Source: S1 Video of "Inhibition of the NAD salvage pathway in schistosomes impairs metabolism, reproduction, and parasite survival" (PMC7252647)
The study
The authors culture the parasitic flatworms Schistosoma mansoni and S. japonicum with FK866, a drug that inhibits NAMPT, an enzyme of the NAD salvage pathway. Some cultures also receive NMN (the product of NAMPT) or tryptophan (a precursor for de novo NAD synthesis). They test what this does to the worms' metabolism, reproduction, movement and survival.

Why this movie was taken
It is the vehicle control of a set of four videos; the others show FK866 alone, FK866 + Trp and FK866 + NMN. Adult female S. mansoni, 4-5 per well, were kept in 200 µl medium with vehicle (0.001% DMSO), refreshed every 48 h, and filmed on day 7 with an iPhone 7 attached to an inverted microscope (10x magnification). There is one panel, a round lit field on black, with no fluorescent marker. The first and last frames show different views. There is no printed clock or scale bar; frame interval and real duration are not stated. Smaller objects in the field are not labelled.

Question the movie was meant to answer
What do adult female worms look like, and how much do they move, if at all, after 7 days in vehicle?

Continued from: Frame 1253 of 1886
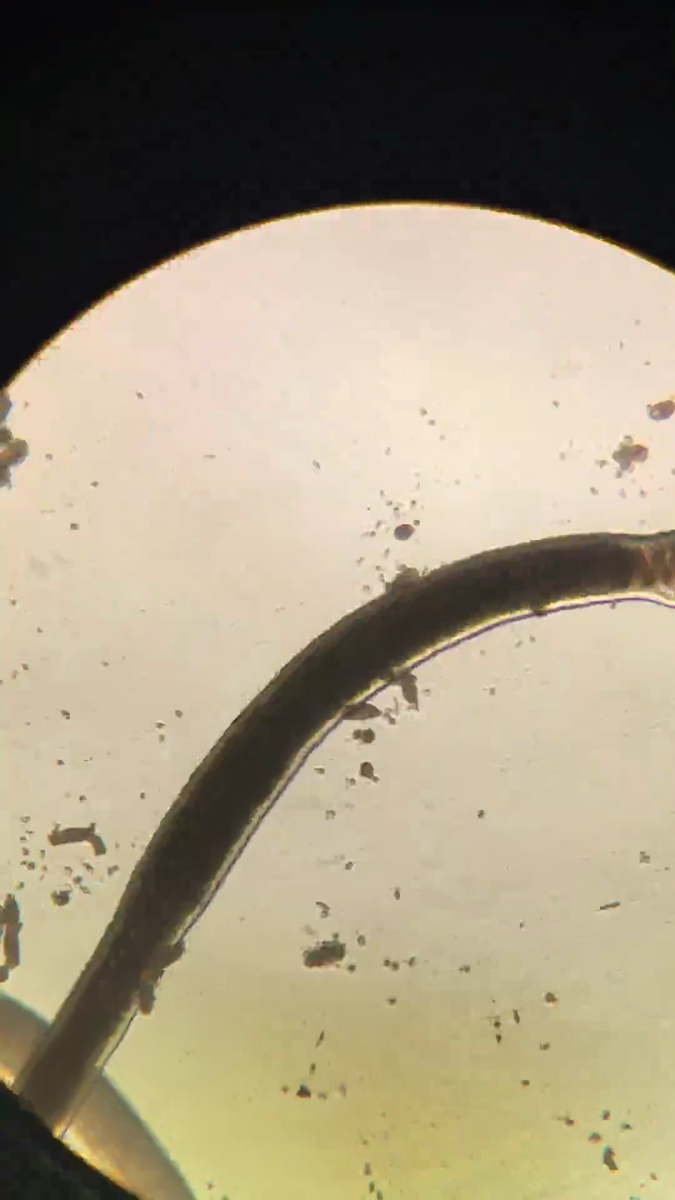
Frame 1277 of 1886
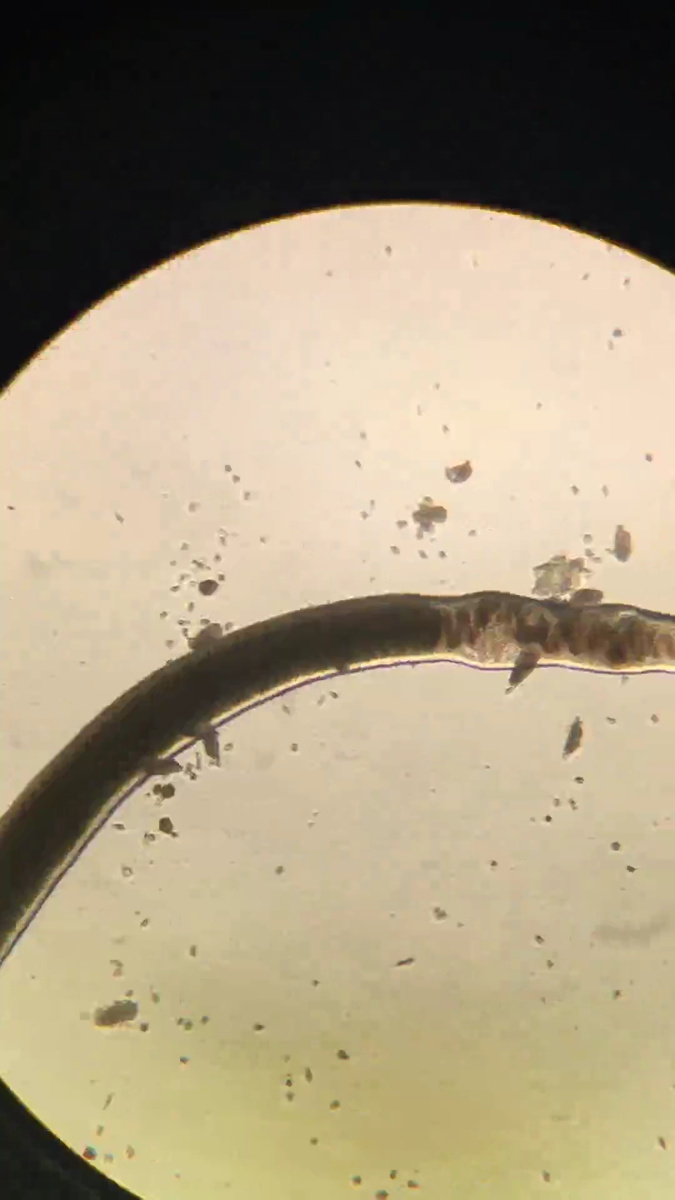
The dark female holds her trunk still: her outer curve, the front limit of her dense interior and the clumps along her flank all keep their places among the dish particles, so only the view travels forward. Resting tone explains this pause, given her earlier movement.

More of her front half now shows a pale, granular patch just ahead of the dense region, then jagged dark bars alternating with translucent gaps. Her width barely changes at the boundary, which weakens the local-constriction idea and favours an anatomical one: packed vitellaria and joined gut behind, probably the ovary and folded, haem-filled gut branches ahead. Her slightly wavy wall there suggests partial shortening, though no contraction is seen.

Small pointed bodies lie against and near this segment. They are shorter and darker than the smooth ovals seen earlier, so they could be malformed eggs or expelled gut material. Her tegument remains continuous.

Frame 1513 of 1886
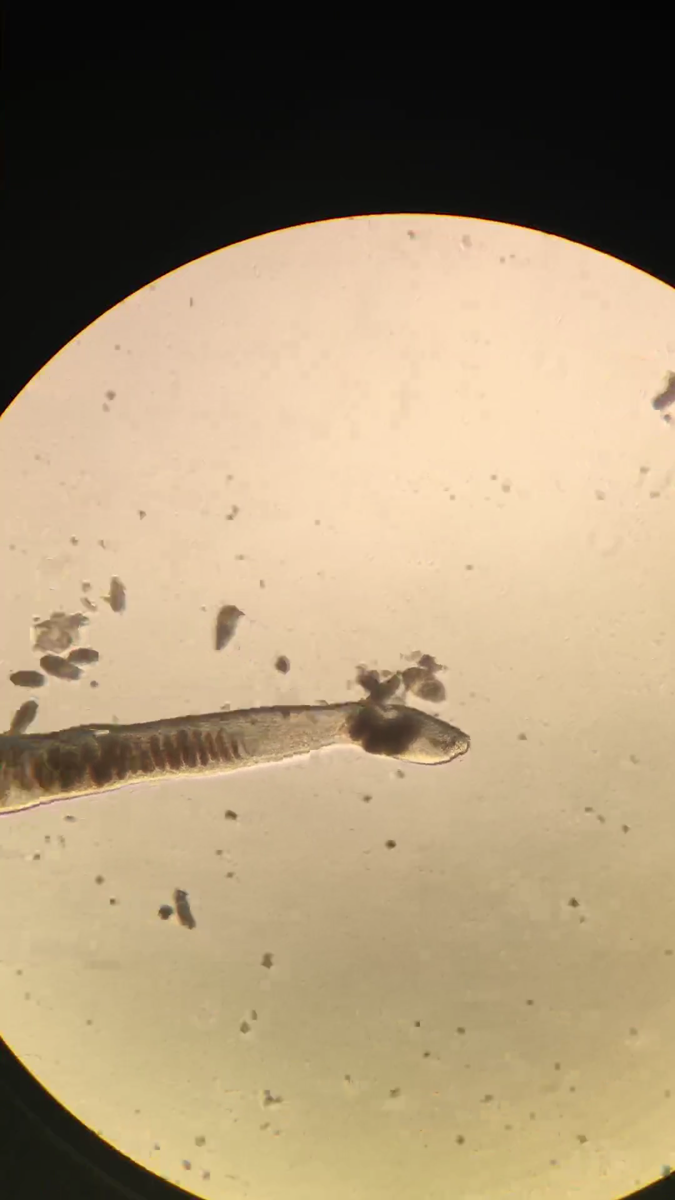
The dark female shortens her front half, then flexes her head. Measured against the dish particles, her head, neck and gut bars all draw back by more than a neck width, so this is true retraction and confirms the partial shortening suspected earlier. Longitudinal muscle probably drives it. Her head starts long and tapered, angled away from the nearby clump, curves toward the clump, then swings away again and ends short and broad, while the dark gut-fork patch creeps slightly forward at the end. No sucker attachment is visible.

Behind a nearly pigment-free neck, the gut contents form evenly spaced transverse bars. Their packing as she shortens fits gut branches pleated like an accordion, with haem pigment filling the folds, though bands of unevenly distributed pigment could look similar.

Her flank also swings sideways by about a body width, uncovering several smooth ovals of similar size. These look more like eggs than the pointed bodies nearby, but no laying is seen. Her tegument stays continuous.

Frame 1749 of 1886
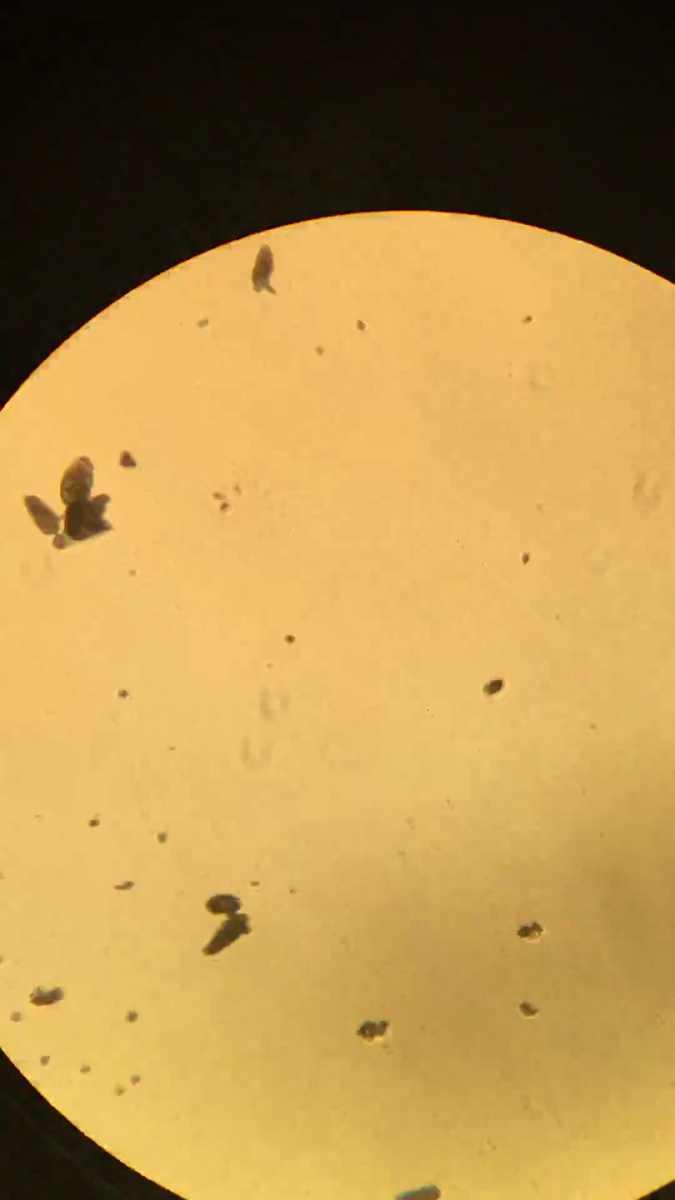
The females have moved far from where they lay, which shows because the view returns to landmarks it passed before. The large egg-like heap and the pair of ovals above it keep their arrangement, but the pale trunk that lay along one flank of the heap (897–969) and was swinging across it (1237–1245) now lies about five body widths away on the other side. What is probably her tail first lies straight (1549–1577); by 1625 its tip is about four tail widths away, her hind body bends into a hook, and the tip then draws back slightly while debris stays put. Its pigment-free end again fits a blind gut that stops short of the tail.

Two females lying side by side have shifted as well. The darker one, with lobed vitellaria over haem-filled gut, runs about two body widths closer to a dish clump than before (541 against 1669), and she no longer crosses her paler neighbour where they crossed earlier (365 against 1709). Repeated bending could do this, with one worm perhaps dragging another, but most steps happened out of view, so crawling cannot be separated from bending.

The heap is the one already seen, so it adds no new eggs. One isolated oval has a small projection near one end that could be the lateral spine of *S. mansoni*. Darker, pointed bodies could be abnormal eggs: worm pairs in one standard medium lay small, misshapen, mostly spineless eggs after about day 6 (PMC6505934).

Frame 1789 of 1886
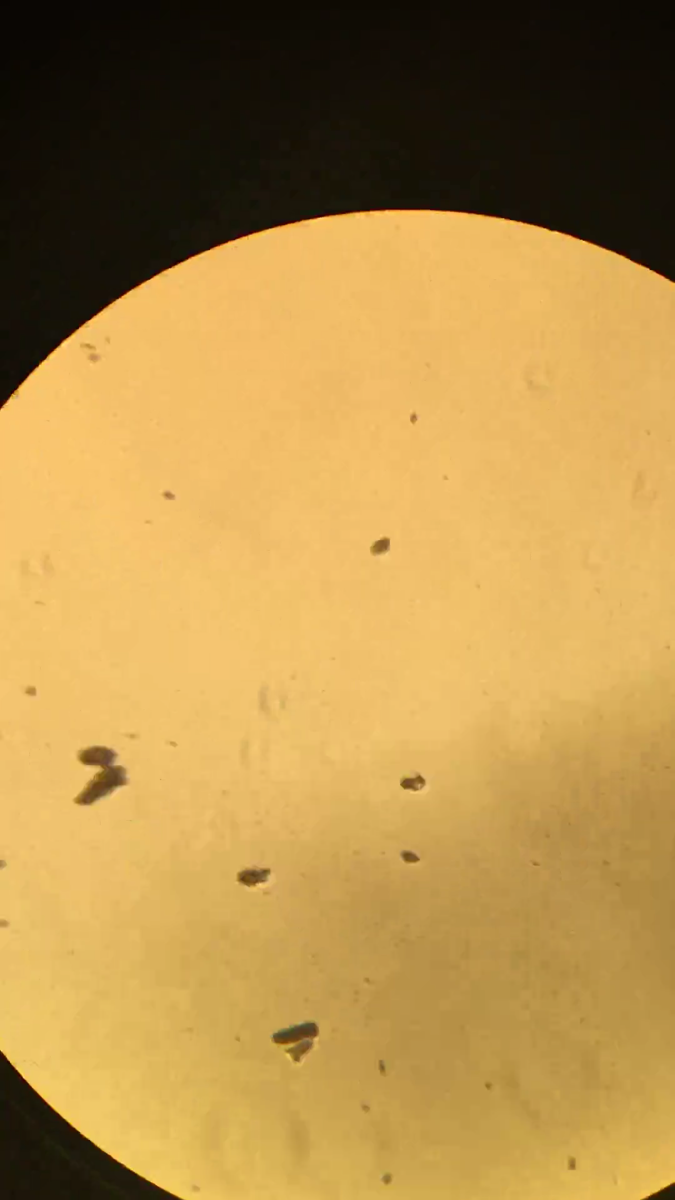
No female is in view, so this interval adds nothing about worm movement or muscle. The ovoid bodies, clumps and fine particles all shift together, keeping their spacing and shape while the view travels across the dish. None moves on its own, so nothing here looks like a swimming larva or a hatching egg.

What remains is probably material the worms left behind. The two granular ovals in the clump that passes out of view have an egg-like outline, but no lateral spine is clear. The straight-sided, angular and much smaller dark bodies that follow fit eggs less well. Schistosomes have no anus and are known to regurgitate digested blood through the mouth, so some could be expelled haem pigment; malformed eggs, shed yolk cells or culture debris are also possible. Egg-like bodies are sparse here compared with the earlier heap, which would fit laying mostly where the females rested, though medium changes could also have moved them.

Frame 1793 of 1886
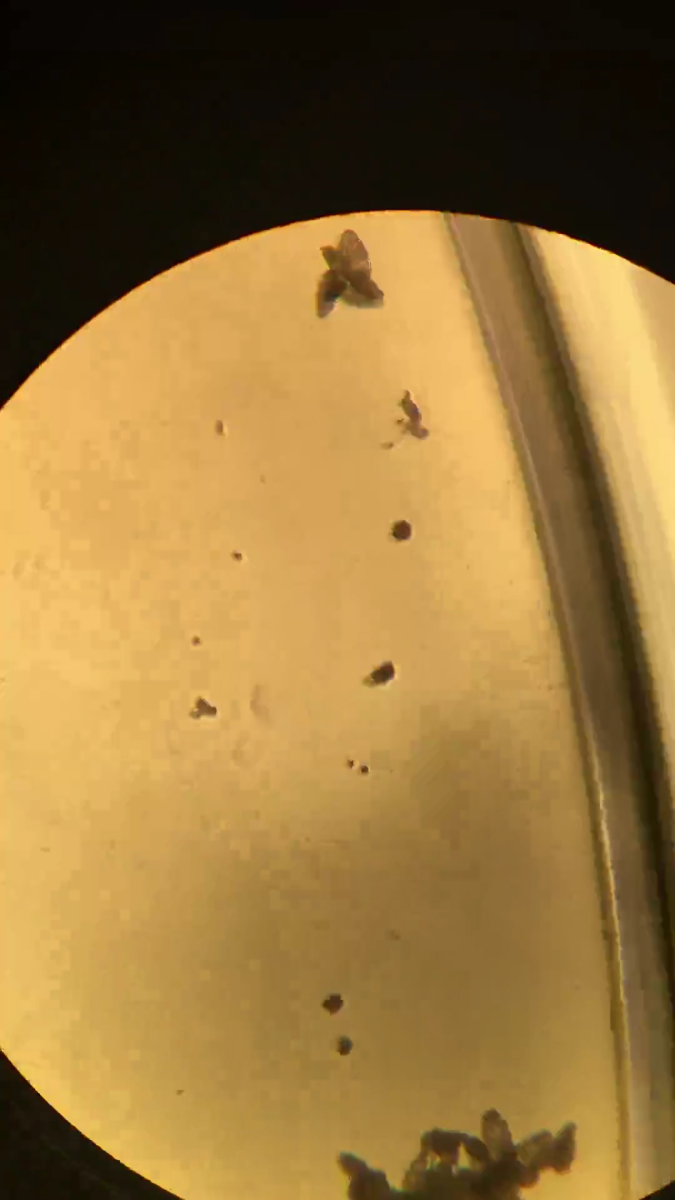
No female is in view, so muscle and movement cannot be judged. The view jumps to the edge of the dish, where the long, evenly wide band is almost certainly the well wall: it shows no gut pigment, taper or internal tissue, so it should not be read as a still worm.

The females have probably left eggs or reproductive material here too. A small cluster of pointed, partly translucent ovals, joined near one end, lies beside the wall, with a larger heap of similar bodies nearby. Their shared size and shape favour eggs, though no lateral spine is clear. Sticky shell material or mucus might hold them together. The small round and irregular dark bodies fit normal eggs less well and could be abnormal eggs, yolk-cell clumps or regurgitated haem.

These clusters, with no worm beside them, weaken my suggestion that egg-like bodies mark where the females rested; medium changes or swirling could have gathered them at the edge. No laying or hatching is seen.

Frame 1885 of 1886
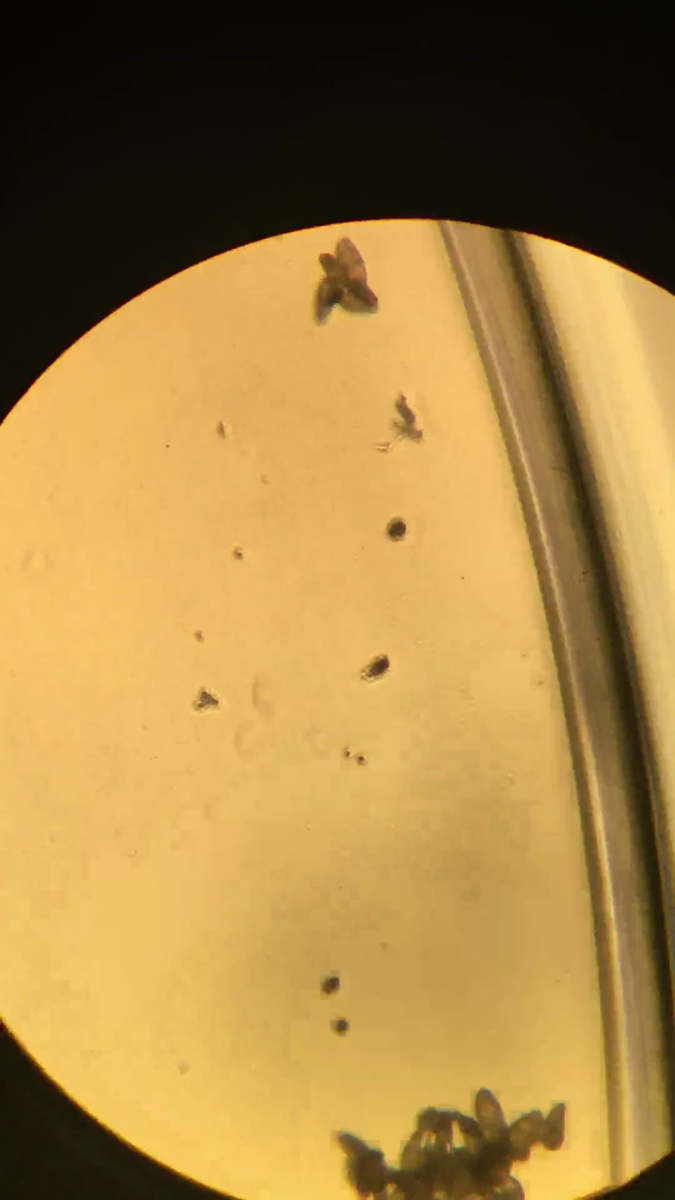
The probable eggs beside the well wall are inert over this interval: the clusters, round dark bodies and fine specks drift slightly together, keeping their spacing and shape. Sharper focus shows several translucent, pointed ovals in the large heap, which fits eggs better than regurgitated haem, though no lateral spine is resolved. Their stillness does not show that they are dead. Schistosome eggs are known to need several days after laying to form a miracidium, and the salt concentration of culture medium suppresses hatching, which fresh water normally triggers. The diffuse shading near the heap has no body outline, so it is probably uneven lighting and not a hidden worm.

No female is in view, so the earlier views must answer the question. After 7 days in vehicle, the females swung their heads, retracted, and squeezed along the body, with no visible tegument damage. With NAMPT uninhibited, that is the active baseline for judging FK866, although this movie measures neither NAD nor ATP.

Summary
Adult female *S. mansoni* move by contracting circular and longitudinal muscle against a fluid-filled body beneath a living tegument. This needs ATP, which schistosomes are known to make largely by NAD-dependent glycolysis. In vehicle, NAMPT was not inhibited, and the females were active on day 7. One head curled three times toward the ventral-sucker side (frames 1–105). Another front end swept sideways and drew back (513–545), and a third head pumped at the mouth, then bent to nearby clumps (597–793). In a paler female, a waist travelled toward the head and another formed behind it (1145–1233), and her trunk then swung across an egg-like heap (by 1245). A darker female held still (1253–1277), then drew back her front half, packed with transverse gut bars, and flexed her head (by 1513). When the view returned to earlier landmarks, trunks and a tail lay several body widths from where they had been (1549–1709). Body walls stayed smooth where visible. Egg-like ovals lay beside the worms and, later, near the well wall (1793–1885). Much other displacement came from the travelling view, and real durations are unknown.

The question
After 7 days in vehicle, the females look structurally intact, with continuous body walls, pigmented gut and dense interiors that fit vitellaria. They clearly move: heads sweep and flex, front ends retract, and trunks bend, constrict and change position while dish particles stay in place. Frames 1–105, 513–545, 597–793, 1145–1253 and 1309–1513 show this directly, and the revisited landmarks (1549–1709) show it again. Trunks are quieter than heads over short stretches, and no sustained crawling is seen. The movie answers appearance and presence of movement clearly, but amount only partly. The moving view, unstated frame interval and uncertain worm identities prevent a rate per worm, and frames 1749–1885 add almost nothing on movement. It cannot show an FK866 effect by itself; in the FK866 video of the same set, two tangles seen early and late kept nearly the same posture, unlike the worms here.

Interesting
1. A lumen behind one female's oral sucker opens and collapses about every 8 frames (605–641). This could be feeding: schistosomes taking in blood grab with the sucker about four times a second (PMC3723592). I am fairly sure of the rhythm, less of any swallowing. High-speed filming with labelled red cells would test it.

2. The paler female's waist travels headward and another forms behind it (1145–1233). This could be a peristaltic wave that mixes gut contents or aids elongation. I am fairly sure of the travelling constriction, less of its function. Fixed-view filming with a fluorescent gut tracer would test it.

3. Ovoid bodies of similar size collect in clusters (945, 1233, 1885), some smooth and some pointed, and the females differ in density. Eggs are likely, but when they were laid and their viability are unknown. Cultured females are known to lose vitelline cells within days, with or without males, and then lay small, misshapen eggs (PMC3283563), so late abnormal laying and vitelline regression are possible here even without the drug. Imaging of lateral spines, daily egg counts and Fast Blue BB staining of vitellaria would test this.

